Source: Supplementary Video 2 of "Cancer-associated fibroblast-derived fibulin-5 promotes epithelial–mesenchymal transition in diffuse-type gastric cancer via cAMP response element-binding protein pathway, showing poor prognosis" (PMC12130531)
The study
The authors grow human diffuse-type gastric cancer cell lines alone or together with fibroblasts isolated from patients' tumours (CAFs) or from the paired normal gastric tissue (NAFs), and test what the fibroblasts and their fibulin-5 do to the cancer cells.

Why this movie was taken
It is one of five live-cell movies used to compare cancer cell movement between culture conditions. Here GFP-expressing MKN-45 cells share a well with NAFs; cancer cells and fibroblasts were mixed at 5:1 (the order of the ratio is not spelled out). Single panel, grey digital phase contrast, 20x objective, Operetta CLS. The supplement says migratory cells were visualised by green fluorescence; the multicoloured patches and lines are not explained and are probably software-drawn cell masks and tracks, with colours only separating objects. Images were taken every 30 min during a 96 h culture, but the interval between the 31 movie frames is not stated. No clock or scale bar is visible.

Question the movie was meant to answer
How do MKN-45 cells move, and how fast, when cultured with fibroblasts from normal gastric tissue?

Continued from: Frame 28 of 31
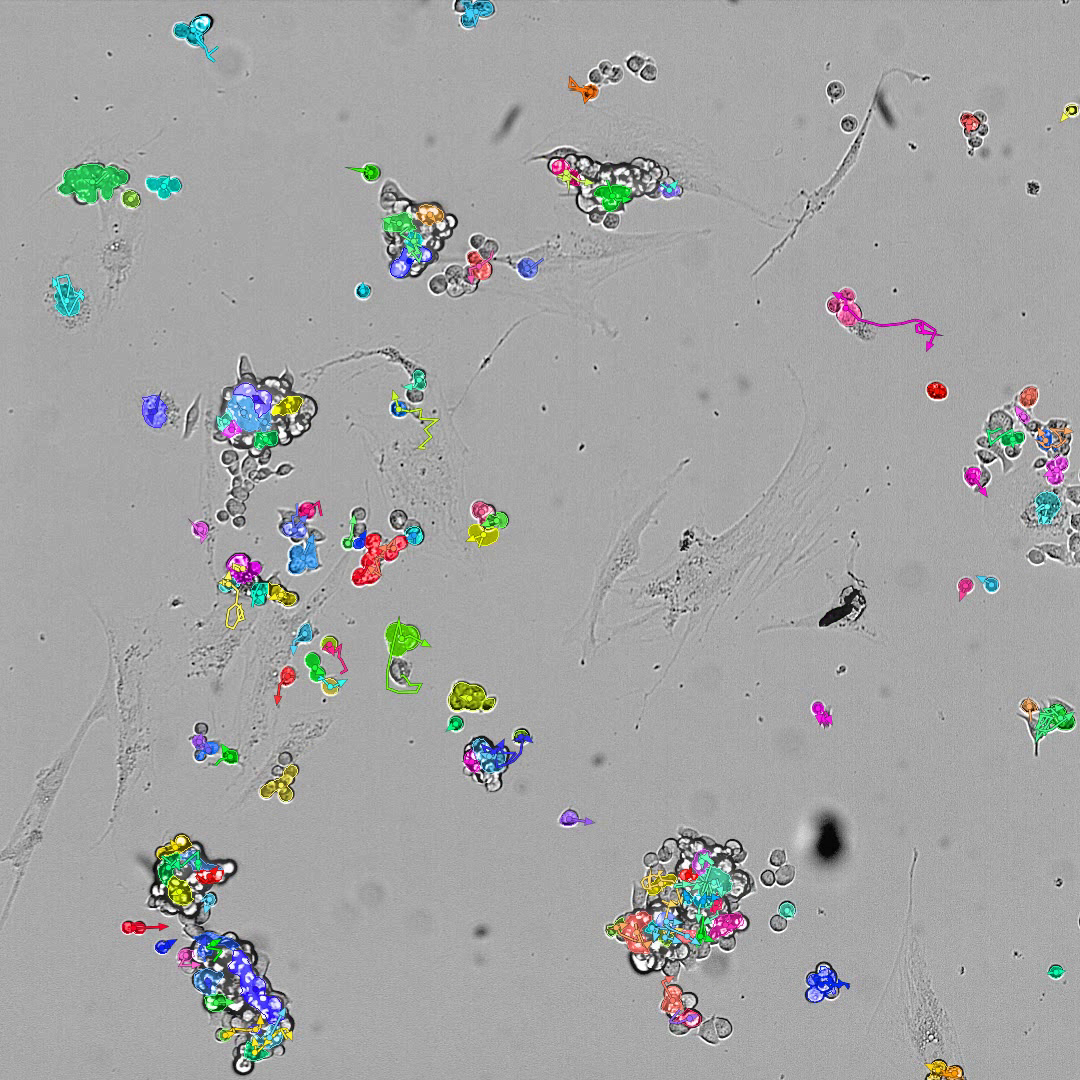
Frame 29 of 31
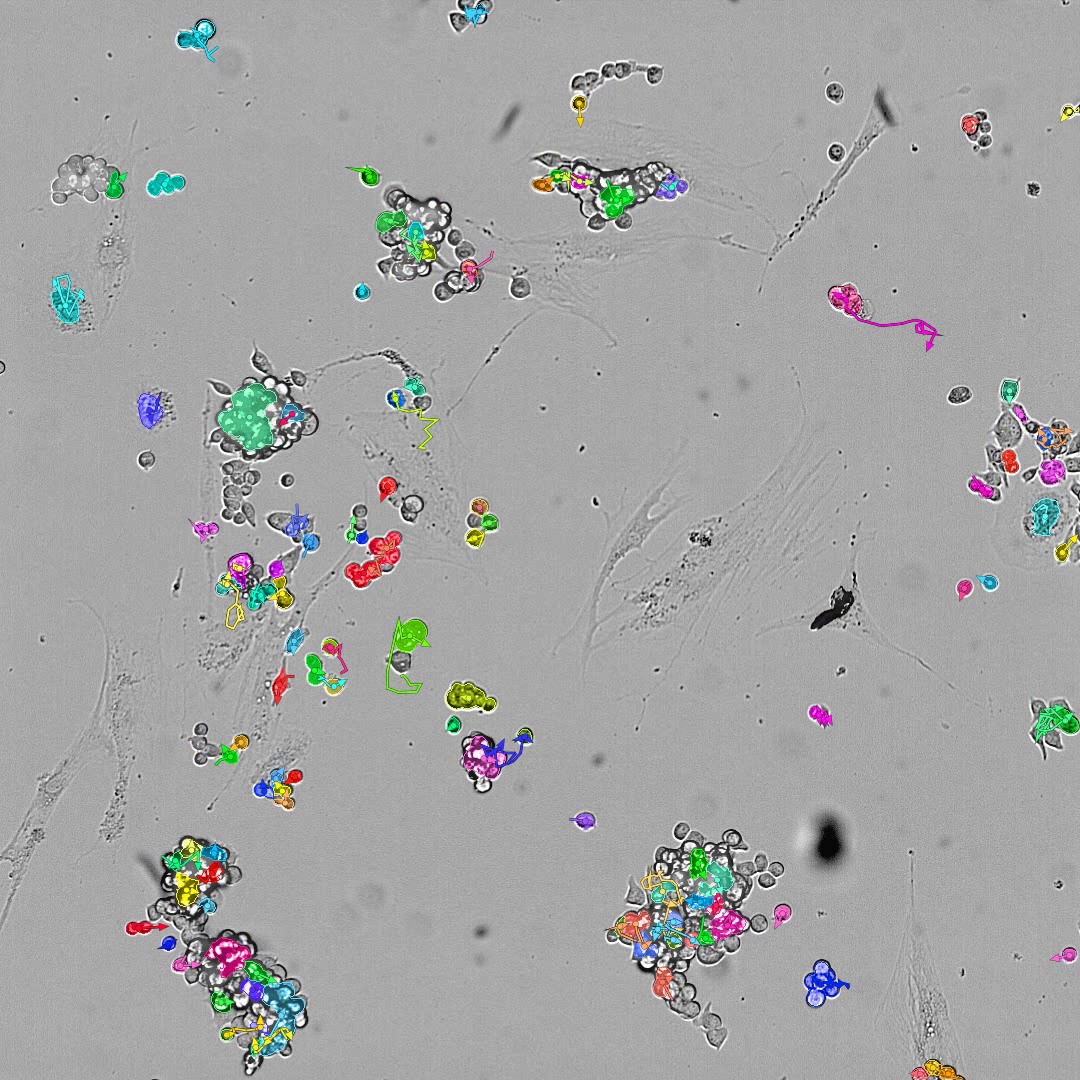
MKN-45 cells are still making short excursions from the large clump. The points on its upper edge last frame have become several tapered cells, now partly separated from the rounded core, so protrusion has progressed to local crawling. The nearby spindle is gone: it may have joined the clump edge or become the round cell below its former place, but its identity is uncertain. Cohesion works alongside crawling: the cells below have gathered into a compact column, separate pairs near the uppermost clump have joined into a curved chain, the two lower-left clumps share a broader cellular bridge, and the chain under the lower large clump has been taken into it as a lobe.

Normal fibroblasts remain more changeable. The departing slim NAF withdrew its hooked upper process and widened there, while its lower end now meets or overlaps a neighbour's extended tail. The small fibroblast holding the black debris has again sent out a long process, along a line it held before drawing in last frame, as expected of cycles of extension and retraction, with little shift of its cargo. One mask now spans much of the large clump, so its track cannot report single-cell motion.

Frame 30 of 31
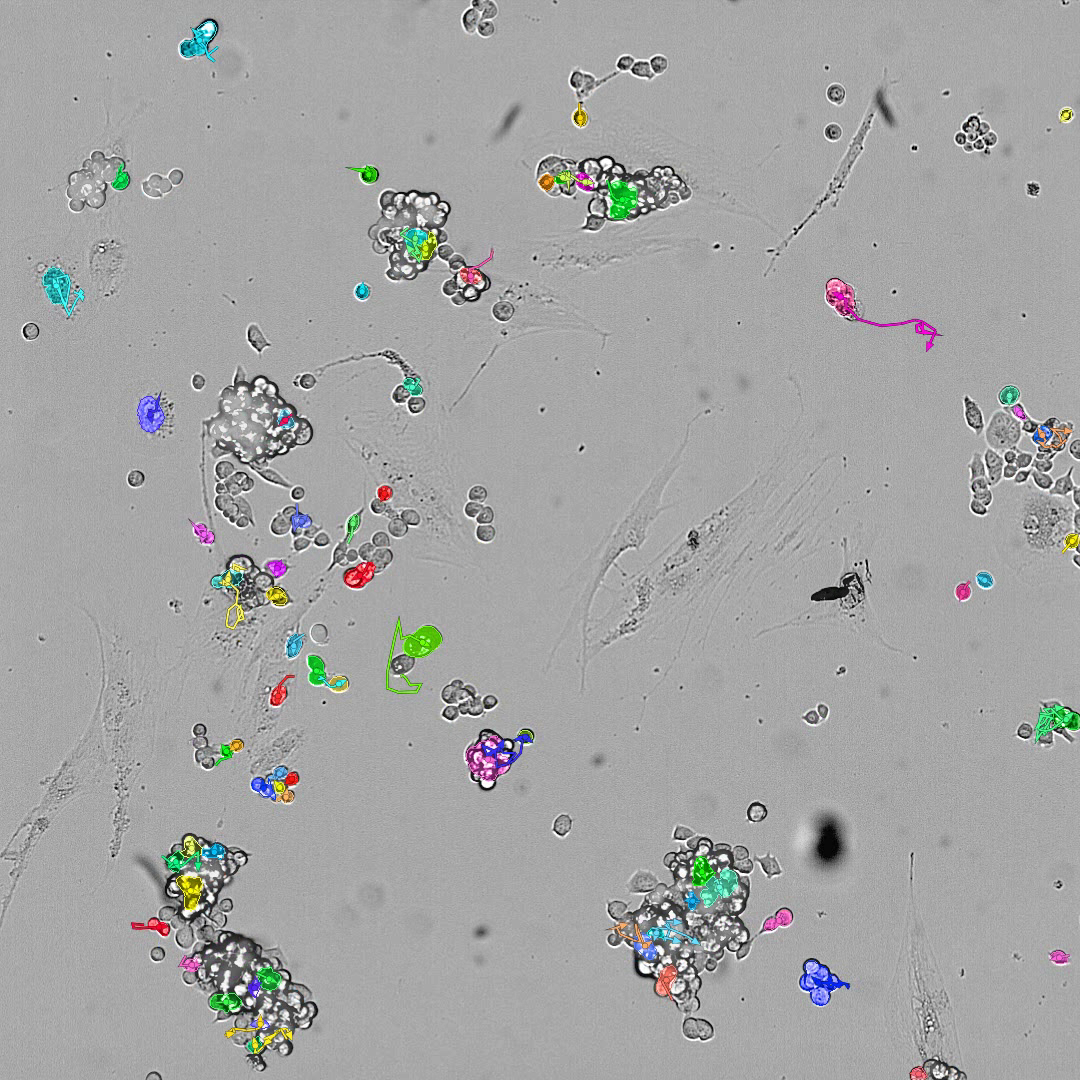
MKN-45 cells have completed several short excursions while the clump cores stay cohesive. Of the tapered cells on the large clump's upper edge, one now lies clear of it and others have probably rounded up nearby, consistent with crawling followed by loss of attachment. The lone cell that left the travelling group has tapered again and now lies beside the clump at the culture's edge, about five cell diameters from where it broke away, so a single MKN-45 cell can cross bare substrate and reach another clump. The lower-right clump has merged with the small group it took in, and a flat, pointed cell and a bright round cell sit just outside it. At its flank, two touching cells trail a fine strand back toward the clump, and the curved chain near the top has parted into groups joined by a thin tether. Such strands suggest that adhesions yield slowly under tension.

Normal fibroblasts are also parting: beneath the uppermost clumps, two granular NAFs are now clearly separate, which fits the earlier division idea but does not prove it. The fibroblast holding the black debris shortened its processes as its cargo swung round, again consistent with cellular traction. Many masks disappeared while their cells remained, so lost tracks do not mean lost cells.

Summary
Times are frame numbers. If the frames span 96 h evenly, each step is about 3 h; growth supports this, because an isolated cell reached about six cells by frame 30, too fast for half-hour steps. Frame 31 repeats frame 30. MKN-45 cells adhere loosely to the dish but cohere with each other, so they mostly build clumps in place. Scattered round cells and small clumps (1) became larger, multilayered clumps by frames 27–30. Division and joining both probably contributed: single cells became touching pairs (23–26), and neighbouring clumps were bridged or merged (13, 29). Tapered cells crawled out from clump edges, and many rounded up or regathered (9, 21, 28–30), so adhesion to the substrate seems brief.

The normal fibroblasts were far more mobile. They spread, repolarised and released long tails (5, 22–25), contracted and respread (23–28), and probably divided (most convincingly at 27–28). Their traction moved dark bodies (13, 18), black debris (22–30) and probably some MKN-45 cells (13, 15, 21), although other clumps stayed put as fibroblasts left or passed.

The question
The movie answers partly. With normal fibroblasts, MKN-45 cells mostly make short, poorly directed excursions of a few cell diameters, with little net travel. Clump cores remain near their starting places from frame 1 to 30, while edge cells crawl out and often return (18–21, 28–30). Larger shifts occur on fibroblasts (13–21) or as a sudden slip that largely reversed (16–21), so some displacement is probably passive. Active travel also occurs without visible fibroblast contact: one small group, still until frame 23, moved about five cell diameters by frame 30, and a cell it shed crossed about five more to the edge clump (26–30).

Absolute speed cannot be given: there is no scale bar or stated interval, masks merge clumps or cover fibroblasts and debris, and drawn paths extend beyond the cell's current position. In the companion movie without fibroblasts (Supplementary Video 1), MKN-45 clumps also grow where they started, with flattened cells at their edges, so these behaviours do not need NAFs. Starting densities were not matched, and what NAFs or CAFs change in speed was not measured here.

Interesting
First, an isolated group of two or three MKN-45 cells near the upper right became about nine in nearly the same place (1, 15, 22, 30), and a single cell at lower right became about six. Local proliferation without dispersal is likely. Small groups also grow in place in the fibroblast-free movie, so fibroblasts are unnecessary for it; whether NAFs alter its rate is open. Frequent imaging with nuclear labels, with and without NAFs, would test it.

Second, MKN-45 cells cohere although this line carries an E-cadherin mutation in a calcium-binding domain and failed a calcium-dependent aggregation test, while keeping E-cadherin at the membrane (PMC2362351). Another study also found that MKN-45 adhere in clusters, with E-cadherin at the contacts (PMC6207784). Residual cadherin or other adhesion molecules may hold them. Cohesion is clear; its mechanism is a guess. Calcium removal, cadherin blocking and mixing two differently labelled populations would separate adhesion from clonal growth.

Third, two compact granular cells surrounded by dark particles persist at left (13–30), one having travelled as a crescent. Both trace back to the flat granular cells seen after a NAF rounded up (8–12), so poorly spread or injured fibroblasts are likelier than unrelated cells, though macrophages carried over from tissue remain possible. Vimentin, CD68 and viability staining would distinguish these.

